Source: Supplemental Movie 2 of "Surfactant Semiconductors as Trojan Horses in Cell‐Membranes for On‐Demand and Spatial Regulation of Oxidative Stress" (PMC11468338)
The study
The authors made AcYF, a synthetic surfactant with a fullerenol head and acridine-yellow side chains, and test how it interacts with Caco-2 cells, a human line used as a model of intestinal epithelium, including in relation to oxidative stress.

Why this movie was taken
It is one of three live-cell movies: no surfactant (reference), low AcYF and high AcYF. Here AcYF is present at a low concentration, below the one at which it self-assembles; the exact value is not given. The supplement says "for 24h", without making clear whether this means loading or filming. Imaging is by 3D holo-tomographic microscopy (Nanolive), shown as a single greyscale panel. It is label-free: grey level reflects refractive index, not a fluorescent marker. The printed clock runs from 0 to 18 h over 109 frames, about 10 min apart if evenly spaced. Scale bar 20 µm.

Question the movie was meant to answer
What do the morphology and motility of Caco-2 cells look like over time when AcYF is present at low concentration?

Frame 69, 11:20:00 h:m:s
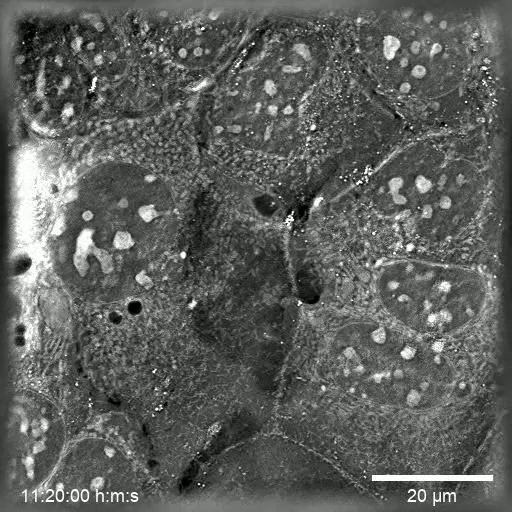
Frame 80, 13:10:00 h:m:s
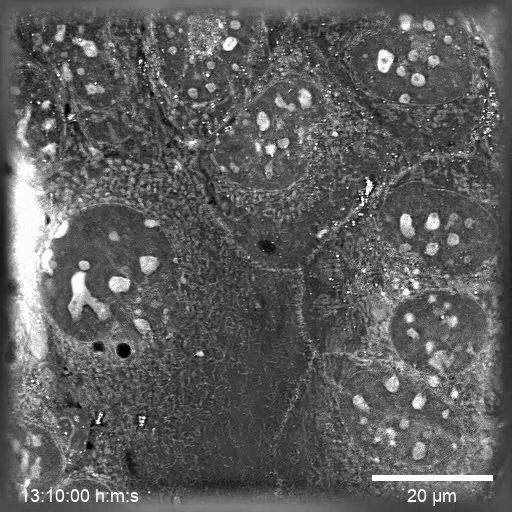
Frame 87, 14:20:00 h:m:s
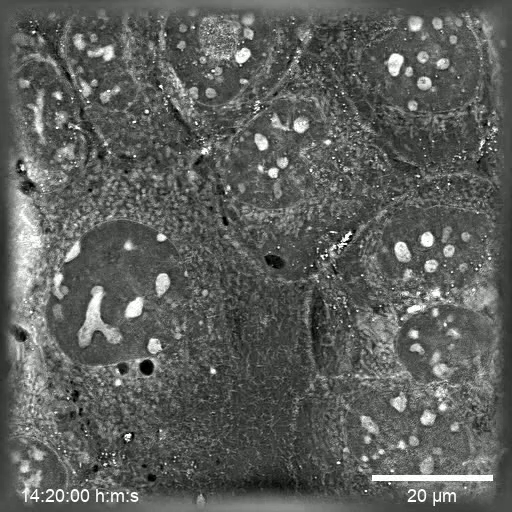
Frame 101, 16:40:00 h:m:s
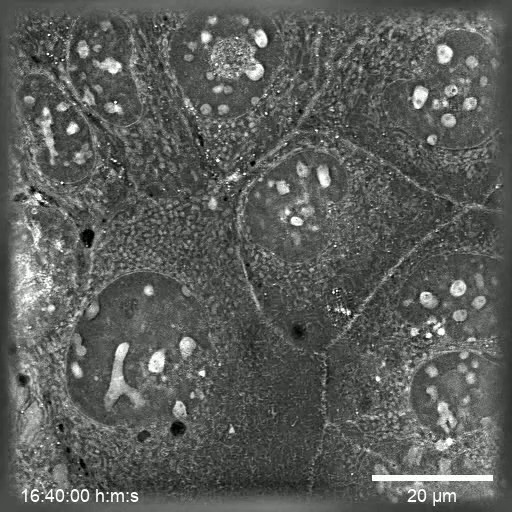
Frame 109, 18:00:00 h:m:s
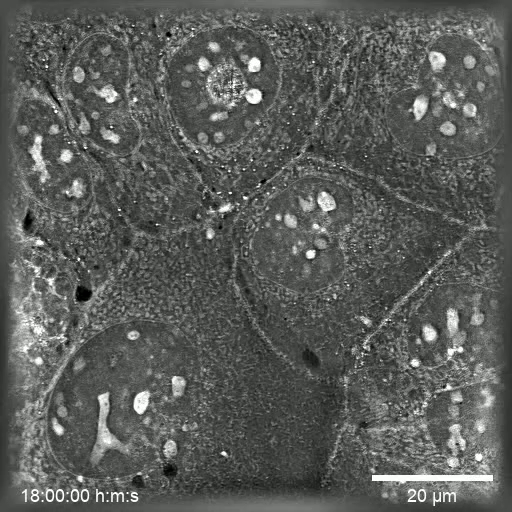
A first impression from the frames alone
A granular hub sits inside the nuclear outline with nucleoli arranged around it, possibly a toroidal nucleus. Seen: a round patch of granules about 7 µm wide enters view near frame 75 and keeps its place within the nuclear outline to frame 109. Nucleoli lie around it. The probable sister, the dome cell, rebuilt a nucleus that curves around granular cytoplasm. Known: nuclei can form with a cytoplasm-filled hole after mitosis, and from memory toroidal nuclei have been linked to chromosome mis-segregation and impaired lysosomes. Inference: chromosomes may have decondensed around a pole, trapping centrosome and organelles. AcYF has not been shown to be involved.

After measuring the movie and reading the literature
A nucleus with granular material in its middle
In one recently divided human intestinal-type cell, a round island of granular material, probably cytoplasm, sits inside the outline of the nucleus for about five hours, resembling the ring-shaped nuclei already described in cancer cell lines.

What would settle this cannot be done with these files: the movie gives one grey plane or projection, with no axial section and no label for DNA, lamin, centrosome or lysosome. What follows rests on one nucleus, 1 of 5 daughter nuclei seen after clear divisions in three movies.

When a cell divides, each chromosome set normally unpacks into one compact nucleus with the cytoplasm outside. In this nucleus a round island of granules sits inside the outline with nucleoli around it. The observation is sound. The island is about 8.7 µm wide and keeps its place for about 5 h. At frame 109 smooth nucleoplasm surrounds it in 24 of 24 directions; in three other late frames a few directions are not clean. The top of the nucleus is outside the field until late, and a granular patch is there about an hour after anaphase, so frame 75 is not its birth.

What the island contains is inferred. It is granular like cytoplasm, but brighter and rougher than the cytoplasm sampled nearby. Its pattern is lost within 10 min whereas nucleoli keep theirs. That argues against a fixed body, but image noise would also erase a pattern. Organelle-rich cytoplasm in a hole or deep pocket is the best reading, at about 75%.

Its probable sister, the dome cell, has a nucleus notched by granular cytoplasm, and an untreated control daughter is notched too. Chromosomes curving round a spindle pole could explain both shapes, but no pole is labelled. Mis-segregation, lysosome impairment and AcYF are all untested. No second island was seen in the two other movies; an automatic count failed to find even the known one, so this absence is by eye only.

The passages read in the source paper do not report it. Figure 2 and Figure S5 show mostly filled nuclei, some lobed or pressed by vacuoles, and no granular central island. Nuclei of this kind are known: toroidal nuclei holding cytosolic components are described in most screened cell lines, a review ties them to lysosomal dysfunction, and chromosome sets bend round poles when Aurora A is inactive. The primary toroidal-nucleus paper could not be opened.

Verdict: a real, single case of a known kind. What is left as new is a label-free time course of one probable toroid beside its probable sister.

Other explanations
1. Pocket from the top or bottom face, nucleus otherwise intact: about 30% (part of the 75% above). One plane cannot separate it from a hole.
2. Organelles over or under an intact nucleus: about 12%. For: bright granules lie over other nuclei (Movie 3). Against: sharp round border, nucleoli in focus at the same level, constant place.
3. Unusual intranuclear body: about 6%. For: brighter than cytoplasm. Against: no fixed pattern over 10 min, though noise could hide one.
4. Reconstruction artefact: about 7%. For: grid-like texture at frame 109 and decorrelation at the floor. Against: the disc moves with the nucleus across the field for 5 h; no such disc seen in neighbours.
5. AcYF as cause: untested. 1 affected nucleus, too few divisions, and notching occurs without the drug.

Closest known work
PMC10822581 (opened; QATS): nearest. Toroidal nuclei, doughnut-shaped with a void holding cytosolic components, are a chromosomal-instability marker, reported in 80% of screened cell lines. Same: shape and probable content. Different: fixed DAPI-stained U2OS and HeLa cells. Left as new: a label-free time course of one probable case with its probable sister.
PMC8414588 (opened by passages): review saying lysosomal dysfunction may lead to toroidal nuclei, citing Almacellas 2021. Nothing here tests lysosomes.
PMC12669695 (opened by passages): without Aurora A activity NuMA accumulates at spindle poles and chromosome sets bend around them, and with one abnormal pole the set there bends. Same: a curved set around a pole would fit the two sisters. Different: inhibited or altered kinase; no pole label here. The keyword search for ring, doughnut or toroid returned no passage using those words for nuclei.
PMC8032240 (Almacellas 2021, primary): not available, so it may already contain live formation or Caco-2.
Donut nuclei after farnesylation inhibitors: memory only; searches did not return it.

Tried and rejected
Threshold outline of the hub: followed it poorly, replaced by radial texture profiles. Whole-field ring detector: failed; the known hub ranked only 36th to 74th among field maxima (score 1.01-1.31) and hundreds of other sites scored above 1.35, so its hits and any absence are not used. That call also found Movie 1 is at a different scale (99 px per 20 µm against 121). Pattern-turnover test: rejects a fixed pattern but cannot separate mobile organelles from noise; in my first version I read it too strongly. Narrowing of the sister's bay is by eye and unmeasured, so it is dropped from the claim. Formation at frame 75 rejected. Link to AcYF not testable.

